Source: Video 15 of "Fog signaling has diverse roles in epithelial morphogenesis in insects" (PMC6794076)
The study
The authors knock down components of the Fog pathway (a secreted ligand, its receptor and a G protein subunit, known from Drosophila to control apical cell constriction) in embryos of the beetle Tribolium castaneum, and film early development to test what the pathway does there.

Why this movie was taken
In Drosophila the transmembrane protein T48 acts in parallel to Fog, so the authors tested the single Tribolium homologue, Tc-T48. Four panels, labelled in the frames: wildtype (top left), Tc-fog RNAi (top right), Tc-T48 RNAi (bottom left), Tc-fog+Tc-T48 RNAi (bottom right). Embryos were injected with dsRNA; Tc-fog dsRNA was used at 1 µg/µL, a dose meant to give only partial knockdown. Green is GAP43-YFP, a cell membrane marker expressed from injected mRNA. Each panel is an average intensity projection of one egg hemisphere from confocal imaging, anterior left, ventral down. The printed clock runs from 0 to 620 min. No scale bar.

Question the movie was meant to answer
How do cell shapes, tissue movements and folding compare between the four treatments, and does reducing Tc-T48, alone or together with Tc-fog, make any difference?

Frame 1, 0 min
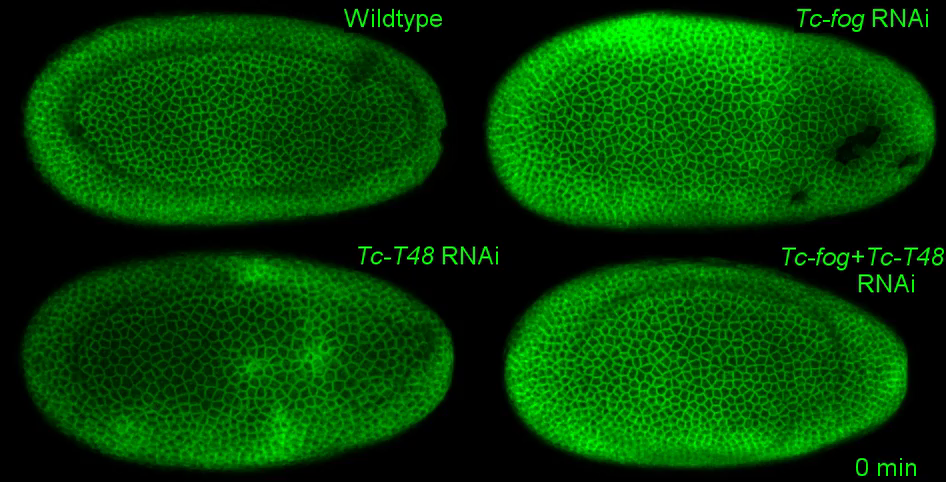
Each egg is enclosed by a blastoderm, a single epithelial layer around the yolk, and the movie catches it before morphogenesis. GAP43-YFP outlines a honeycomb of small polygonal cells from pole to pole, with no clear boundary between tissues and no fold, only a tiny notch at the wildtype posterior pole.

In normal *Tribolium* development, known from other work, anterior and dorsal cells become the serosa, flattening and spreading over the egg. The remaining cells condense toward the ventral and posterior side as the germ rudiment, which folds inward at the posterior, forms amnion and dorsal ectoderm (PMC6047830) and internalises mesoderm along the ventral midline. In *Drosophila*, Fog activates RhoGEF2 through a receptor and G protein, while T48 anchors RhoGEF2 at the apical membrane (PMC5042651). Partial Tc-fog knockdown leaves some signalling, so an added contribution from Tc-T48 could show up in the double knockdown.

The treatments cannot yet be ranked. Mid-flank cells in the Tc-T48 RNAi embryo cover about 1.5 times the wildtype area, perhaps because this egg holds fewer cells. Holes near the posterior of the Tc-fog RNAi embryo are probably places where the blastoderm failed to close, since the study's other Fog-pathway knockdowns show many such holes. Patchy brightness probably reflects uneven spread of injected mRNA, so cell outlines are the safer comparison.

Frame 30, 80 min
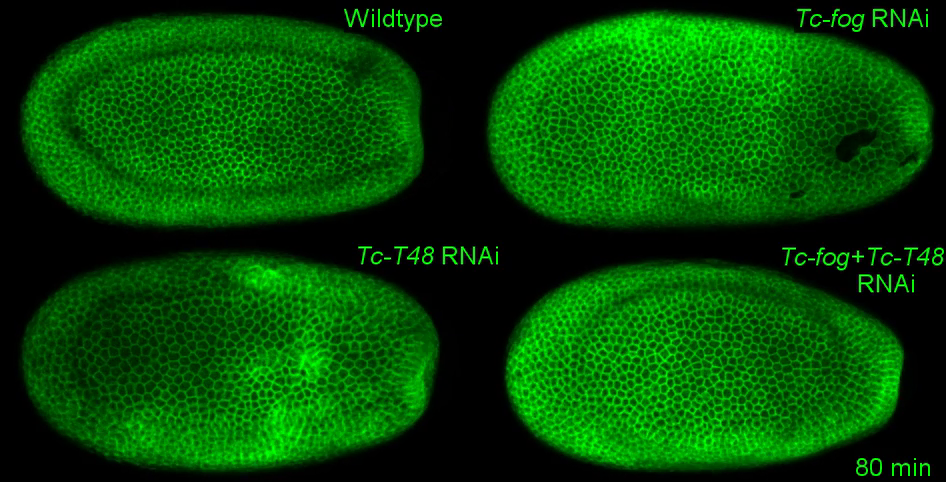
The posterior blastoderm begins to bend inward, the start of the primitive pit where the germ rudiment will fold in. In wildtype, the pole draws back steadily by about 5% of egg length, is flat by about 50 min and slightly concave by 80 min. The Tc-T48 RNAi embryo follows closely: its pole flattens, then dents inward, and nearby cells are crowded and drawn out toward the dent. Tc-T48 is therefore not obviously needed to start this bending.

The double-knockdown pole flattens but retracts only about 1%, while the Tc-fog RNAi pole stays nearly rounded. That fits weakened apical constriction when Fog is low, although constriction and myosin are not resolved here, and differences in staging or viewing angle could contribute. The double knockdown looks no worse than Tc-fog RNAi alone, so no added Tc-T48 effect is evident.

The holes in the Tc-fog RNAi epithelium persist and the smaller ones narrow slightly, so they do not spread; this fits incomplete closure of the blastoderm better than ongoing damage.

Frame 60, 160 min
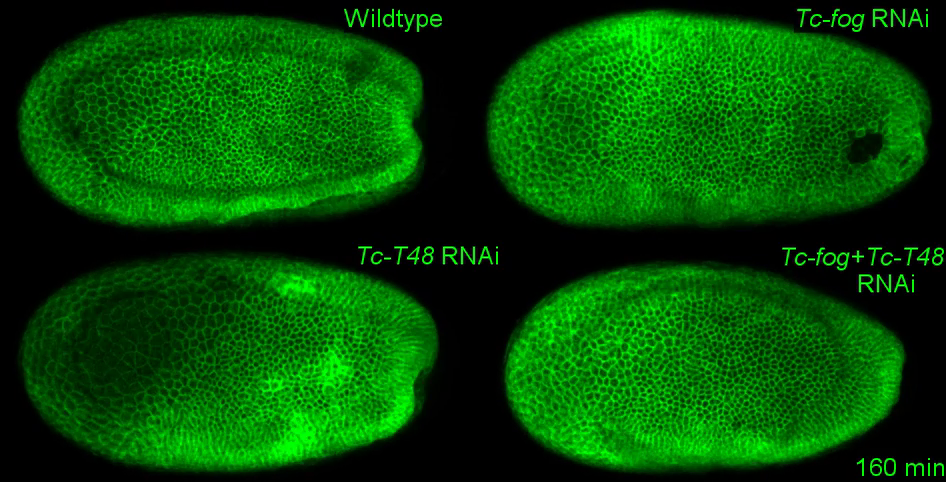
The blastoderm is now separating into two cell populations. In all four embryos, posterior and ventral cells become smaller and more densely packed, while anterior cells stay large or broaden. This fits another round of division in the germ rudiment that the future serosa skips, plus early condensation; the mitoses themselves are not resolved. Small cells spread at about 110–120 min in the double knockdown and by about 120 min with Tc-fog RNAi, no later than in wildtype (about 130 min) or Tc-T48 RNAi, so a younger stage is unlikely to explain the weak pit of either Fog-depleted embryo.

Wildtype tissue deepens its posterior dent until about 110–120 min, loosens around 130–140 min, perhaps because dividing cells interrupt contraction, then forms a sharp notch. By 160 min its ventral flank drops below a crisp edge, possibly marking presumptive mesoderm, whose cells probably do not become columnar like the ectoderm (PMC6047830). Tc-T48 RNAi tissue also eases outward at about 130–140 min but keeps a visible pit surrounded by radially stretched cells; no ventral edge shows, though viewing angle may hide it. The pole indents only slightly with Tc-fog RNAi and stays blunt in the double knockdown, so adding Tc-T48 RNAi has no evident extra effect.

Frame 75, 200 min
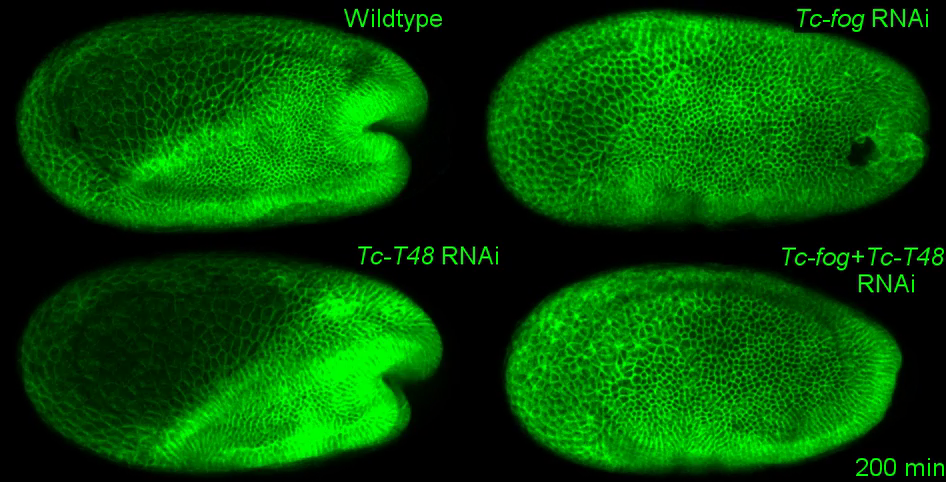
The germ rudiment is now condensing and folding in at the posterior while the serosa spreads. In wildtype, the notch deepens into a cleft between dorsal and ventral lips, most obviously after about 180 min. An oblique border separates small, packed rudiment cells from broad anterior-dorsal serosal cells, whose weak GAP43-YFP fits a thinning, flattening sheet. Contraction at the pit and serosal spreading probably act together, but forces are not measured.

Tc-T48 RNAi tissue does much the same 10–20 min later, within possible staging differences: its pit becomes a deep cleft, and its serosal cells broaden at least as much.

With Tc-fog RNAi, alone or combined, anterior cells enlarge only about 1.2–1.3-fold from the start, against roughly twofold in wildtype; the border stays diffuse and more transverse, and no comparable cleft forms. Low Fog thus seems to impair both folding and serosal spreading, directly or through tissue coupling; Tc-T48 RNAi adds no clear effect.

The wildtype ventral edge shrinks toward the posterior and fades. The strip below it may be mesoderm moving ventrally out of view, but this side view cannot confirm internalisation.

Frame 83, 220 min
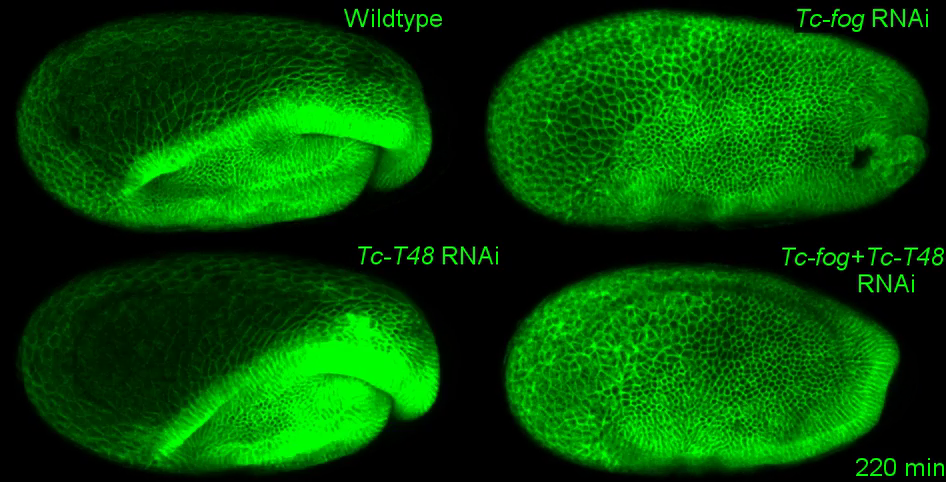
The posterior fold now closes over the germ rudiment like a hood. In wildtype, the dorsal lip curls ventrally past the pole, turning the open cleft into an overlapping flap, fastest after about 210 min. The oblique border sharpens into a continuous rim running toward the anterior ventral side, with the rudiment sinking beneath it. This is probably the amniotic fold, whose intense GAP43-YFP partly reflects stacked, edge-on membranes.

Tc-T48 RNAi tissue does the same, with little of its earlier lag left. A marked patch of dorsal cells moves toward the pole and ventrally, and neighbouring cells broaden or stretch, so dorsal tissue is drawn over the rudiment as the serosa expands. Tc-T48 is therefore not visibly needed for this step.

With Tc-fog RNAi, anterior cells widen a little more but no hood forms. The double-knockdown pole becomes only shallowly concave, its cells stretched toward the dent: folding is weakened or delayed rather than abolished, consistent with residual Fog activity. Adding Tc-T48 RNAi still shows no clear extra defect.

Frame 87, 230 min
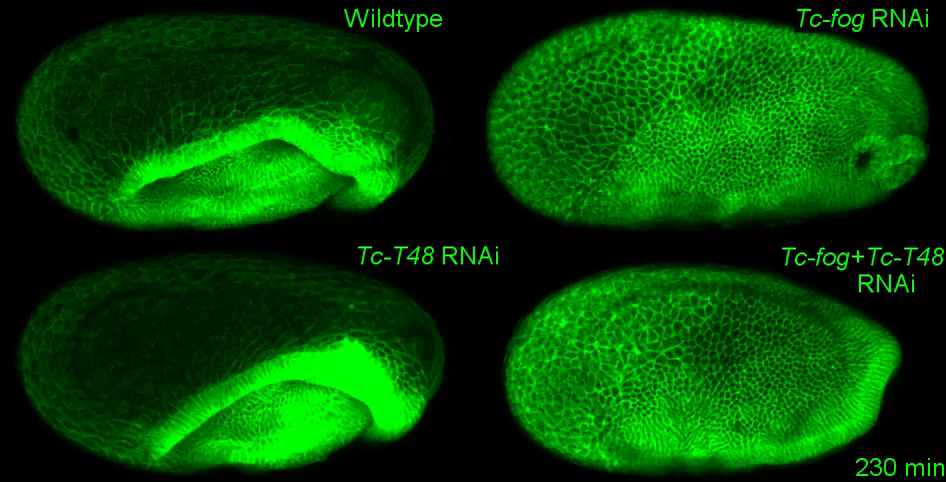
The serosa now wraps around the posterior pole as the amniotic fold sweeps ventrally over the germ rudiment. In wildtype, broad, weakly labelled cells replace the packed bright tissue at the pole. The posterior rim drops obliquely toward the ventral side, while its anterior end barely moves, so the window of exposed rudiment closes mainly from behind. Dorsal cells behind the rim look larger and more open, as expected if they are flattening as they are drawn over the pole. Serosal spreading and active bending or contraction at the rim could both drive this; the membrane marker cannot separate them.

Tc-T48 RNAi tissue keeps pace: its marked dorsal patch is carried ventrally to the rim, and pale serosa reaches the pole. This further supports normal folding without full Tc-T48 function.

With Tc-fog RNAi, alone or combined, the rudiment stays broadly exposed. The double-knockdown pole keeps its shallow dent, with no hood, and still shows no clear added Tc-T48 effect.

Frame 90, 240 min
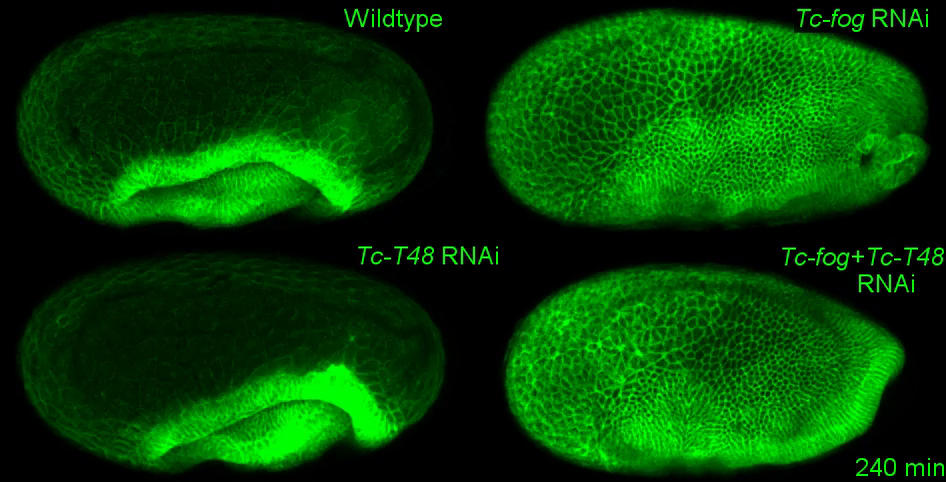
The serosa now encloses the posterior pole, and the amniotic fold is closing the window over the germ rudiment from behind. In wildtype, the posterior lip clears the pole and moves ventrally and anteriorly, leaving broad, pale serosal cells in its wake. The middle of the rim also drops, while its anterior end again advances little. The rudiment still exposed has a bumpier ventral contour, perhaps from buckling as it condenses and shortens.

Tc-T48 RNAi tissue makes the same moves. Its heavily labelled dorsal patch shrinks from view, probably by rolling under the rim, so closure is still not visibly dependent on Tc-T48.

With Tc-fog RNAi, dorsal cells widen farther toward the posterior and small cells become more confined ventrally, so the border, earlier transverse, is turning oblique. Double-knockdown ventral cells converge into a fan of stretched outlines, and the dorsal corner of the pole sharpens slightly. Condensation and serosal spreading therefore look delayed or weakened rather than absent, still without a hood or clear added Tc-T48 effect.

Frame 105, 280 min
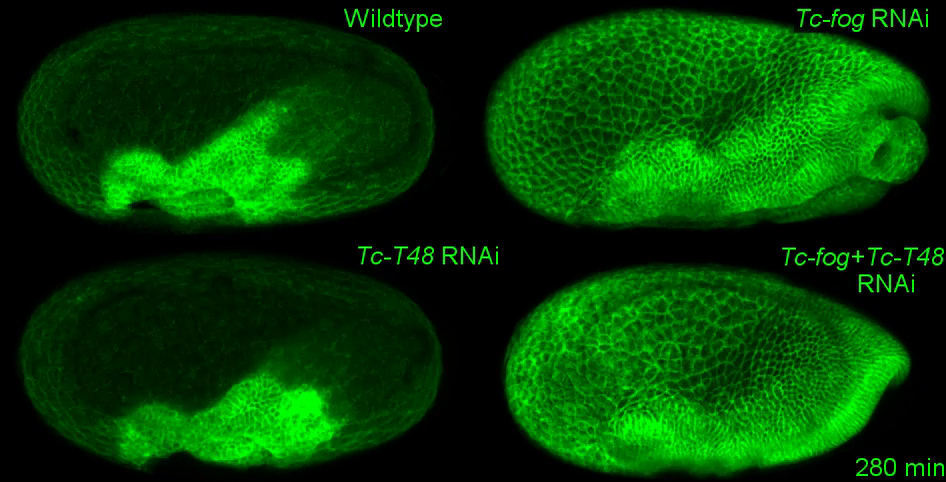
The serosa is now sealing the germ rudiment inside the egg. In wildtype, the rim closes in from behind and from the dorsal side, reducing the window to a small ventral oval. Serosal cells behind it are drawn out into spindles, consistent with tension around the opening. The bright rim becomes a lobed sheet of small cells, probably folded rudiment and amnion showing through thin serosa; the anterior lobe may be a developing head lobe.

Tc-T48 RNAi tissue does the same. Its window is still clear at 260 min and mostly out of view by 280 min apart from a ventral gap near the head, so closure keeps pace with wildtype, though its final seal may be hidden ventrally.

With Tc-fog RNAi, dorsal cells broaden, the rudiment border becomes oblique and lobed, and a dorsal lip begins to overhang the pole. A ventral strip drops below a crisp edge, much as in wildtype near 160 min. Tissue around the old hole now protrudes as a ring, complicating the posterior fold. The double-knockdown pole sharpens and hooks slightly ventrally as ventral cells pack together. Both therefore show late, incomplete folding, without a clear added Tc-T48 effect.

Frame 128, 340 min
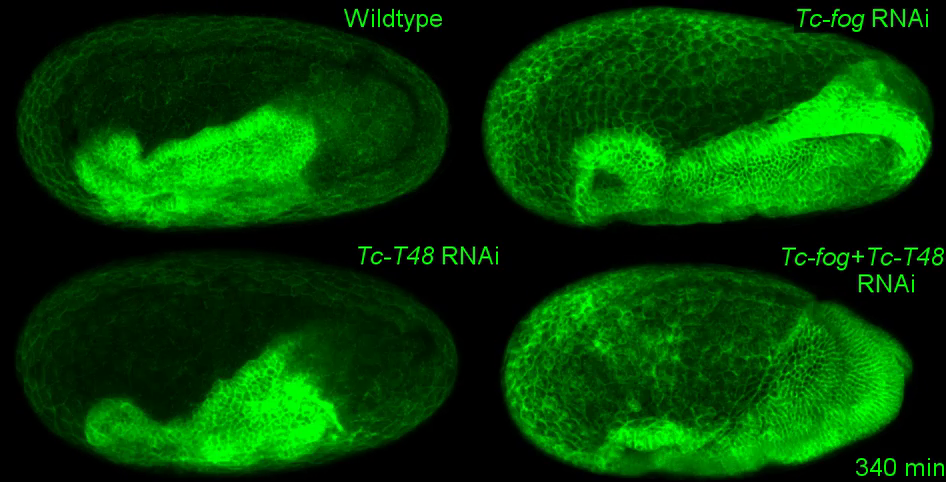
The wildtype serosa nearly closes its window over the germ rudiment. The ventral opening narrows through 300–310 min, is a small oval of exposed columnar cells at 320–330 min and only a remnant at 340 min, ringed by stretched serosal cells. The germ band then smooths and lengthens, its head lobe advancing anteriorly while its posterior end barely moves, probably early extension by cell rearrangement. The Tc-T48 RNAi window, seen edge-on, is lost at about 330–340 min and its head lobe advances similarly, again without a clear defect.

With Tc-fog RNAi, a hood is evident by 290–300 min, roughly 80–90 min late. The posterior lip covers the damaged ring by about 330 min, and an anterior fold frames a pocket near the head. Optical sections of this same embryo in a companion movie show the anterior epithelium thinning into serosa over this period. Partial Fog loss therefore delays folding and flattening without abolishing them.

The double knockdown also makes an anterior pocket, which narrows to a slit. Its hooked pole broadens, however, and the rudiment bulges outward behind a sharp new transverse border with the serosa. Other Tc-fog RNAi embryos in the study likewise leave the rudiment exposed, so this split could reflect deeper Fog knockdown as easily as an added Tc-T48 effect.

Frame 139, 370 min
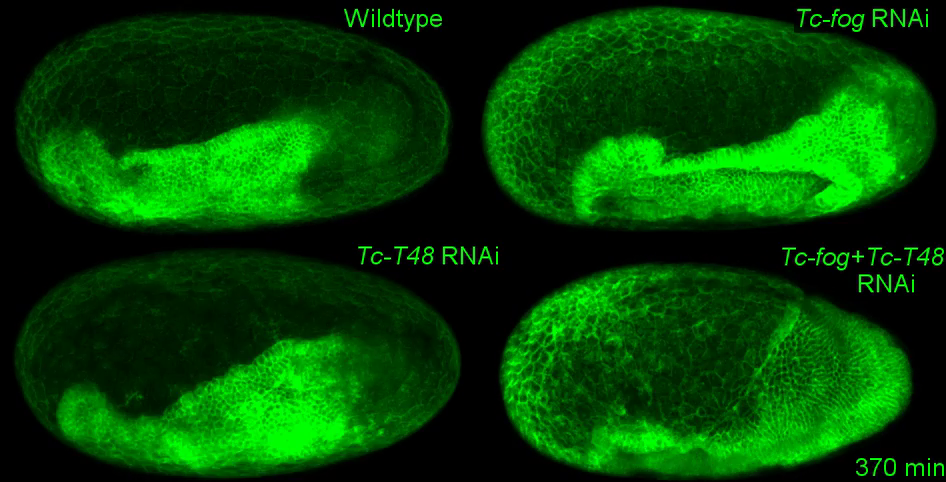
The delayed *Tc-fog* RNAi embryo now covers most of its germ rudiment, while the wildtype window finally closes at about 350 min. The *Tc-fog* RNAi posterior amniotic fold sweeps round the pole, then ventrally and anteriorly, fastest after about 350 min, while the dorsal rim descends. The exposed rudiment shrinks to a long ventral slot, pale serosa wraps the pole behind it, and the anterior pocket collapses into the continuous rim. This resembles wildtype around 240–270 min, so residual Fog probably sustains the normal sequence on a late schedule.

The double knockdown diverges further. Its serosal border stays sharp and transverse, and the hooked pole relaxes into a smooth dome of stretched rudiment cells with no hood. Only the anterior fold persists. The same combination, an exposed posterior behind a transverse border, occurs with Tc-fog RNAi alone in companion movies, so one embryo cannot attribute it to losing Tc-T48.

Wildtype and Tc-T48 RNAi heads advance anteriorly, mostly by 360 min, as their germ bands lengthen. The Tc-T48 RNAi posterior also spreads backward, so Tc-T48 still looks dispensable when Fog is intact.

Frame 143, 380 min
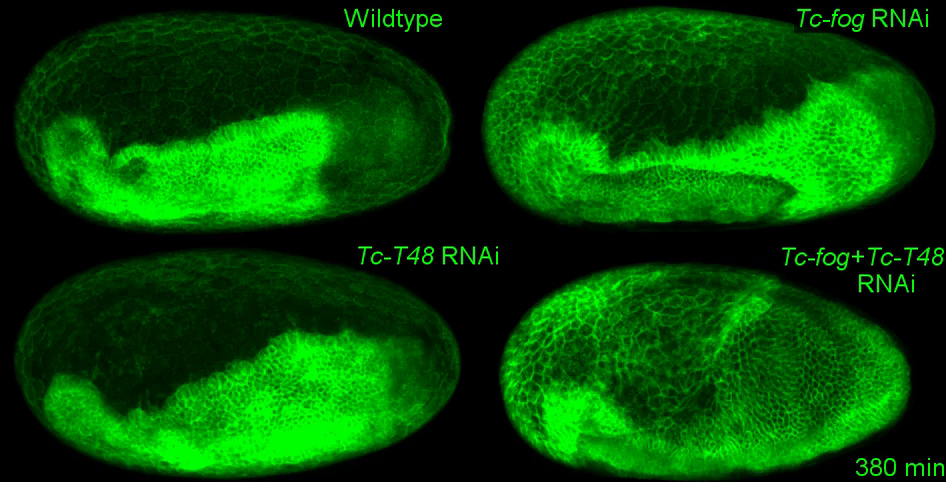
Delayed amniotic folding continues in the *Tc-fog* RNAi embryo while its rudiment shifts anteriorly. The posterior lip advances over the ventral window, and serosal cells beside the rim are drawn toward it, consistent with tension. The head-end fold flattens and moves forward, and the pocket beneath it is lost, but the slot of exposed rudiment remains open.

In the double knockdown, the head tissue condenses into a compact patch farther anteriorly, with no pocket now visible. The still uncovered posterior rudiment pushes its border forward. Dorsally, cells pile into a thicker ridge there, perhaps buckling or folding where rudiment meets serosa, so tissue still deforms without making a posterior hood. An added Tc-T48 effect remains possible, but unequal Fog loss is not excluded.

Wildtype and Tc-T48 RNAi germ bands extend further at the posterior, the latter more obviously, and the Tc-T48 head also advances. All four embryos shift abruptly together, so a sampling gap may exaggerate these rates.

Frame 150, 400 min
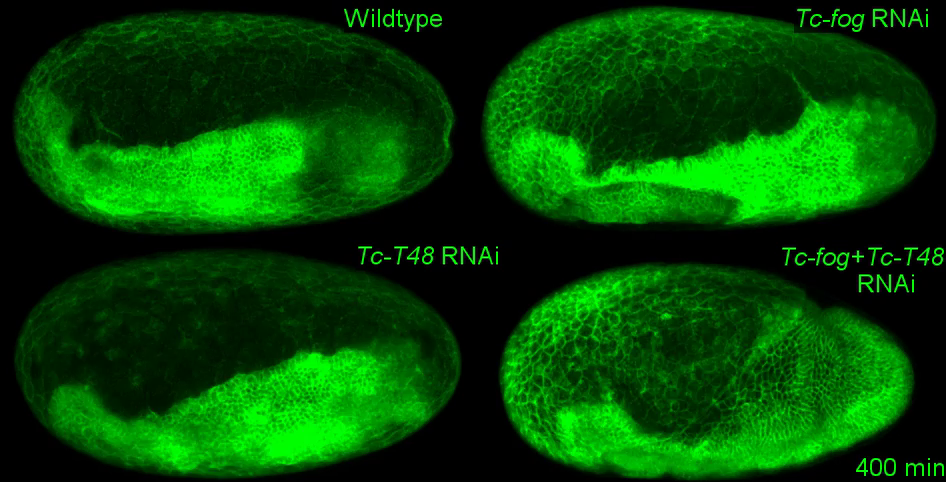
The double-knockdown egg now folds its uncovered rudiment across the dorsal side. The serosal border, which had pushed forward, moves back toward the posterior; a shallow dorsal dent at about 390 min deepens into a notch by 400 min, and rudiment cells behind the border crowd into transverse bands. Serosal expansion probably compresses the rudiment until it buckles, though a late, misplaced amniotic fold could look similar. No hood covers the pole, so this embryo remains worse than the *Tc-fog* RNAi embryo beside it, with unequal Fog loss still a sufficient explanation.

In the *Tc-fog* RNAi embryo, the posterior lip keeps advancing and shortens the ventral window, still open. The dorsal rim descends, leaving a thin strand of stretched tissue at its peak, probably a persisting tether to the serosa.

Wildtype tissue slides anteriorly and its head wraps up the anterior pole, while a fainter posterior patch probably marks germ band lying deeper in yolk. The Tc-T48 RNAi germ band narrows, its dorsal edge dropping ventrally, still without a clear defect.

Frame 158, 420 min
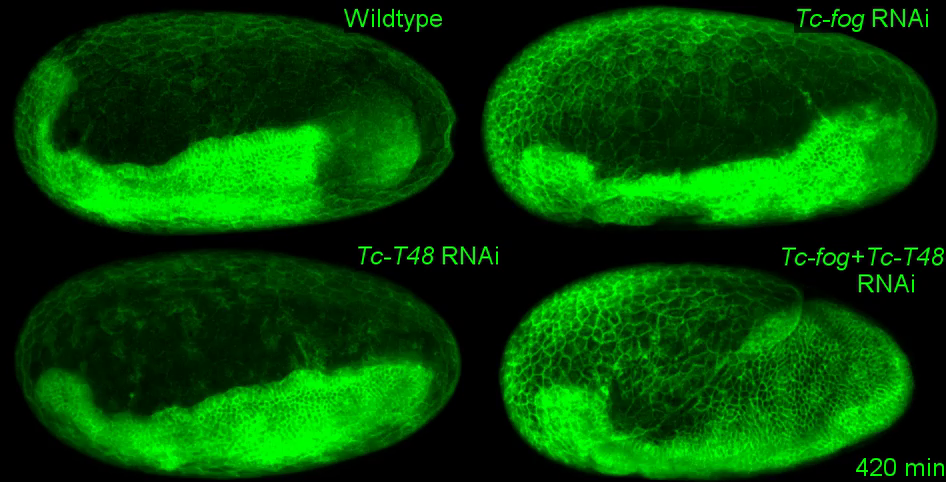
The double-knockdown egg converts its dorsal notch into a short overlapping fold. By 410 min the transverse bands smooth out as the rudiment surges anteriorly and ventrally, leaving an oblique border. By 420 min the sheet has drawn back and a dorsal dent returns, but the serosa now overhangs as a thin lip with small, packed cells beneath. The reversible bands fit passive compression; pulsatile movements of germband and yolk are known in normal *Tribolium* embryos (PMC6047830). The lasting lip favours a late, misplaced amniotic fold more than the earlier note did. The posterior rudiment stays uncovered.

In the *Tc-fog* RNAi embryo, the window narrows and shortens from about a third to about a quarter of egg length, mostly after 410 min, while the dorsal rim descends and smooths and the strand thins. The rudiment is still exposed ventrally, so delayed closure continues rather than being nearly complete.

Wildtype and Tc-T48 RNAi germ bands keep elongating. The wildtype head climbs the anterior pole and its deep posterior patch gains a rounded edge. The Tc-T48 RNAi band narrows and reaches toward the posterior pole, mostly by 410 min, still without a clear defect.

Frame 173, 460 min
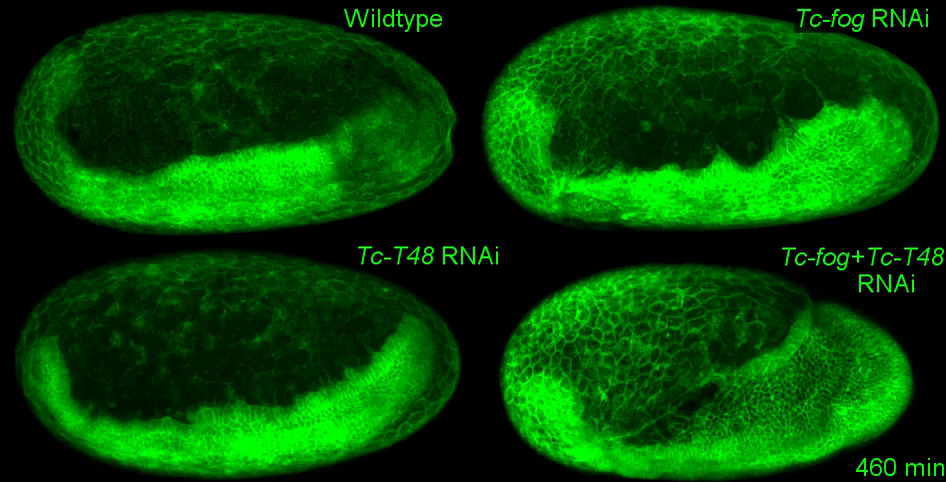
The germ bands keep elongating until their ends wrap around the poles. The Tc-T48 RNAi band narrows ventrally while its head climbs the anterior pole and its tail curves up the posterior one, most clearly after 450 min. Convergent extension probably drives this, still without a clear defect. The wildtype band also narrows, and its deep posterior patch nears the main band, whereas the head signal at the anterior pole fades.

In the *Tc-fog* RNAi embryo, the head sweeps up the anterior pole, mostly between 430 and 440 min, and the band's dorsal edge becomes drawn into points, probably tethered and under tension. The ventral window shrinks steadily but remains open at 460 min, as a small oval just behind the head about an eighth of egg length long. Wildtype closed its window more than 100 min earlier.

In the double knockdown, the dorsal notch flattens by 440 min as the rudiment surges forward, then re-forms by 450 min. Such repeated reversals suggest yolk movements, but the oblique fold sharpens and lengthens ventrally, supporting a misplaced amniotic fold. A dark gap opens along this fold at 450 min and enlarges by 460 min, so the serosa and rudiment are being pulled apart there. The posterior rudiment stays uncovered.

